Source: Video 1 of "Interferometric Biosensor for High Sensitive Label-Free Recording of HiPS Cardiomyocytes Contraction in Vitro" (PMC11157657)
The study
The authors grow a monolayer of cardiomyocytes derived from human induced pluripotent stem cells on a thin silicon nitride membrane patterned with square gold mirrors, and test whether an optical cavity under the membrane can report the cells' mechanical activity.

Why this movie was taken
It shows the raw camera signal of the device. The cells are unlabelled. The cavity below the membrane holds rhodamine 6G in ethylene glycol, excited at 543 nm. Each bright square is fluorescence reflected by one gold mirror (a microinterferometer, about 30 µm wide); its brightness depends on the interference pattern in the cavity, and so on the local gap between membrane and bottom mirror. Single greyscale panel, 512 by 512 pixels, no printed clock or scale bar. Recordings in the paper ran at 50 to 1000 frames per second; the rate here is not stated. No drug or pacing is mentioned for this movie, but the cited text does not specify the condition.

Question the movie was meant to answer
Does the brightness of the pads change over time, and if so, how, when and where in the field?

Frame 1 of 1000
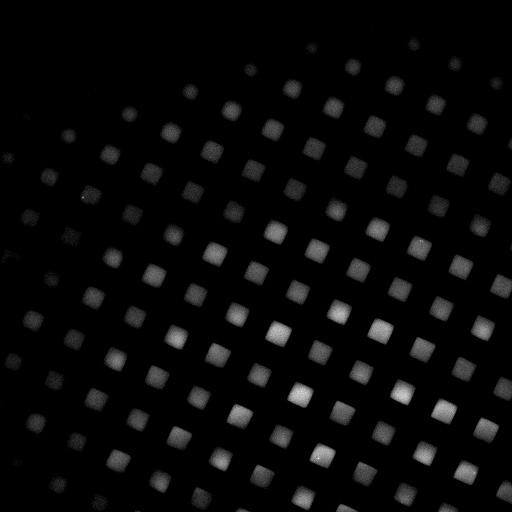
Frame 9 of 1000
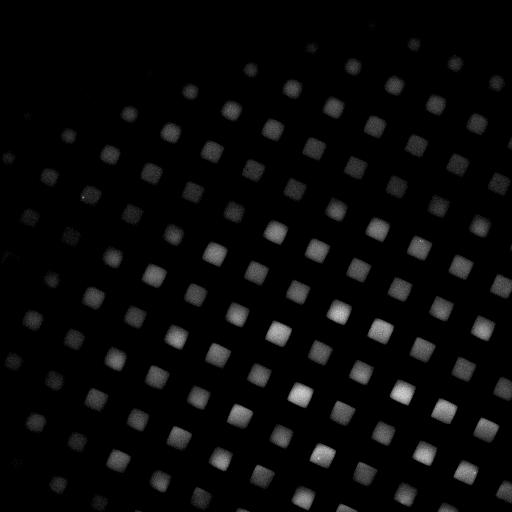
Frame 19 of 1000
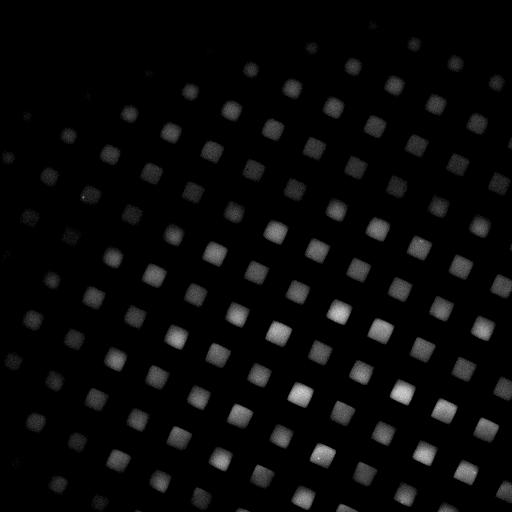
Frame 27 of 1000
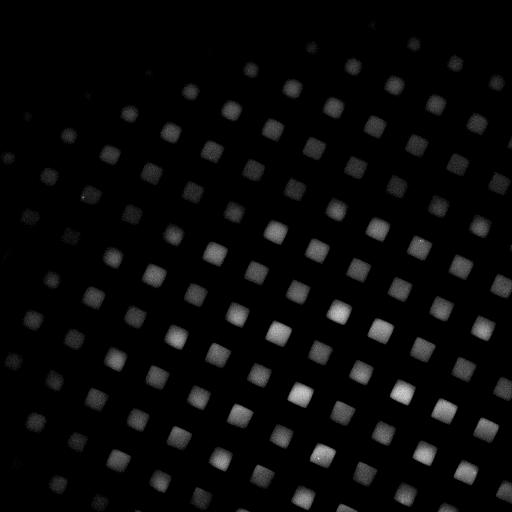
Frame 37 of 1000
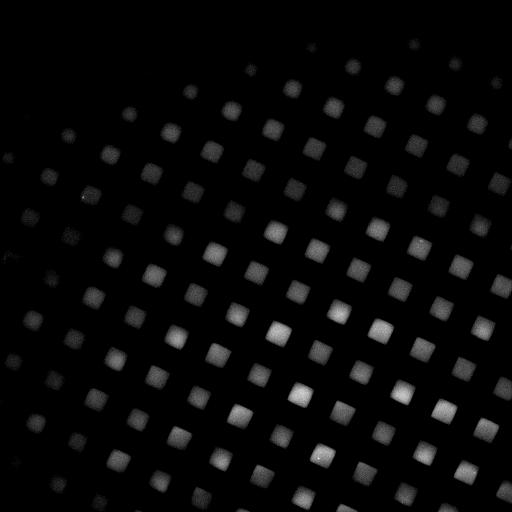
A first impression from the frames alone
The two-frame lag runs along the gradient in brightness and fringe order, as viscous drag in a wedge-shaped cavity might produce. In every beat measured, the brighter side deflects, peaks and recovers about two frames before the dimmer side, and the order persists while the fringes move. A rolling shutter can add at most about one frame, so it cannot explain all of this. If filmed at 50 frames per second, the implied speed is far below normal conduction in hiPSC-cardiomyocyte sheets. Inference: if the dimmer side has the thinner layer of viscous dye solution, squeeze-film drag, which rises steeply as a gap narrows, would delay the membrane there even if all cells contracted together. Slow conduction through a poorly coupled sheet remains possible. The direction of the lag along the fringes, where gap height is constant, would help to separate the two and has not been mapped.

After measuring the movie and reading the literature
Beat delays ignore the cavity's fringe pattern
In one recording, spots on the beating membrane move at slightly different but repeatable times, yet the latest spots form a patch that cuts across the interference fringes and usually first moves the wrong way, so a thinner layer of viscous liquid on one side is an unlikely cause.

What is missing comes first: no change of liquid, moved pacing or calcium signal accompanies this movie, and the other two movies show no fringes. The cause of the delay is therefore untested, and everything below concerns one recording.

The cells beat about every 37 frames, and each beat bends the membrane. The first reader saw one side move about two frames before the other and suggested that a thinner film of viscous dye delays the dimmer side.

Timing differences are real. Across 90 pads the middle 90% span 3.7 frames, and odd and even beats agree (r=0.99). In 27 of 27 pads that both brighten and darken, lag hardly depends on polarity, and image row explains 0.2% of variance, so fringe optics and rolling shutter do not make it.

The direction is not as described. Lower right against upper left reproduces the reader's order, but both left and right edges are early and a patch left of centre is late. Lag does not follow fringe order (rho -0.05, p=0.61), and pads in the same gap bin differ by up to 2.6-4.4 frames in 8 of 8 bins. Dropping the late patch changes nothing (rho -0.08). By the reader's own test, isochrones that cross the fringes count against wedge drag. Some results lean its way: a rejected, probably aliased fit gave rho 0.25, and pad pairs across orders differ slightly more than pairs within one (1.02 v 0.91 frames).

The latest pads also move the wrong way first: 6 of 6 pads and 30 of 35 beats, never in recovery, and 0 of 215 control beats in early pads. Only 4 of 11 moderately late pads do so. Local drag or an optical turning point should not produce an onset-only reversal. Two motions learned from 73 other pads fit the 17 late pads better than a pure delay in 17 of 17, clearly in four and narrowly elsewhere. For the 73 pads themselves, delay, drag and mixture fit about equally, so mixing is established only for the late patch.

The simplest reading is that the membrane carries two motions slightly out of step, perhaps because groups of cells pull unequally or at different times. Fluid pushed sideways could do the same without a wedge. The nearest known result, PMC9299844, reports multiphasic and delayed contraction in such monolayers on rigid surfaces; the source paper says its membrane can bend in different modes but maps no timing. What is left is a vertical, onset-only reversal in one patch, and a caution against reading half-maximum time there as local activation.

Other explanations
1. Wedge squeeze-film drag (the reader's idea), about 4% as main cause. Against: no dependence on fringe order, with or without the late patch; simulated low-pass widens the beat by 0.9-1.4 frames for a 3-4 frame time constant, while late pads are not wider (-0.15 v +0.09; width-lag rho -0.08); local drag cannot reverse onset. 5.7 orders of about 0.2 um against the paper's modelled 15 um gap changes h^-3 by about a quarter (inference; actual gap unmeasured). For it: an earlier fringe fit, probably aliased, gave rho=0.25, p=0.015 with order; pads 90-150 px apart differ slightly more across orders than within one (median 1.02 v 0.91 frames; 380 and 122 pairs); cubic R2 0.15 with order is not zero; and low-pass fits pads below 1 frame as well as any model.
2. Non-local fluid displacement (an early region pushes fluid under its neighbour), about 15%. Could reverse onset without a wedge; untested.
3. Simple conduction delay in a uniform sheet, about 10%. For: smooth map (neighbour r 0.85). Against: early zones on both sides of a late patch, reversed onset. It cannot be excluded for the 84 of 90 less-late pads.
4. Optical or camera artefact, below 5%. Against: reversal at onset only (30 v 0 of 35 beats), same lag in both polarities, no row effect, no repeated frames.

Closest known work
Nearest: PMC9299844 (opened, passages). hiPSC-CM monolayers on rigid surfaces show multiphasic contraction and delayed transients despite identical action potentials; its model has weaker cells stretched by neighbours. Same: regionally reversed and delayed motion. Differs: in-plane motion on glass or plastic. Left as new: a fixed patch of vertical, onset-only reversal on a suspended membrane, in one recording.
PMC7511828 (opened, passages): contraction need not follow electrical order; a central region may be passively stretched. Differs: motion vectors on a multielectrode plate.
PMC13628578 (opened, passages): synchronous beating versus slow travelling waves in chips. Differs: no membrane readout.
PMC8196160 (opened, passages): interference imaging of beating neonatal cardiomyocytes at 100 fps. Differs: elastic microcavity; no monolayer lag map in passages read.
PMC11157657 (source, opened): membrane modes stated, not mapped.
Searches for fluid-drag delay under cardiac sheets found nothing relevant.

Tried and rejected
The first fringe fit, one value per pad, gave a weak lag-order correlation (rho 0.25, p=0.015) but a pattern contradicting the visible bands; replaced by the four-point fit, whose best starts agreed. A per-pad wavevector fit gave no output. The first two-component comparison used a basis that included the tested pads; repeated held-out. si_003 first looked black because its signal is only in green. Timing maps of si_003 and si_004 are at their sampling limit and were not used. The 50 fps rate was not adopted: it fits the spontaneous rate in Figure 3b but is unstated, so no speeds are given.

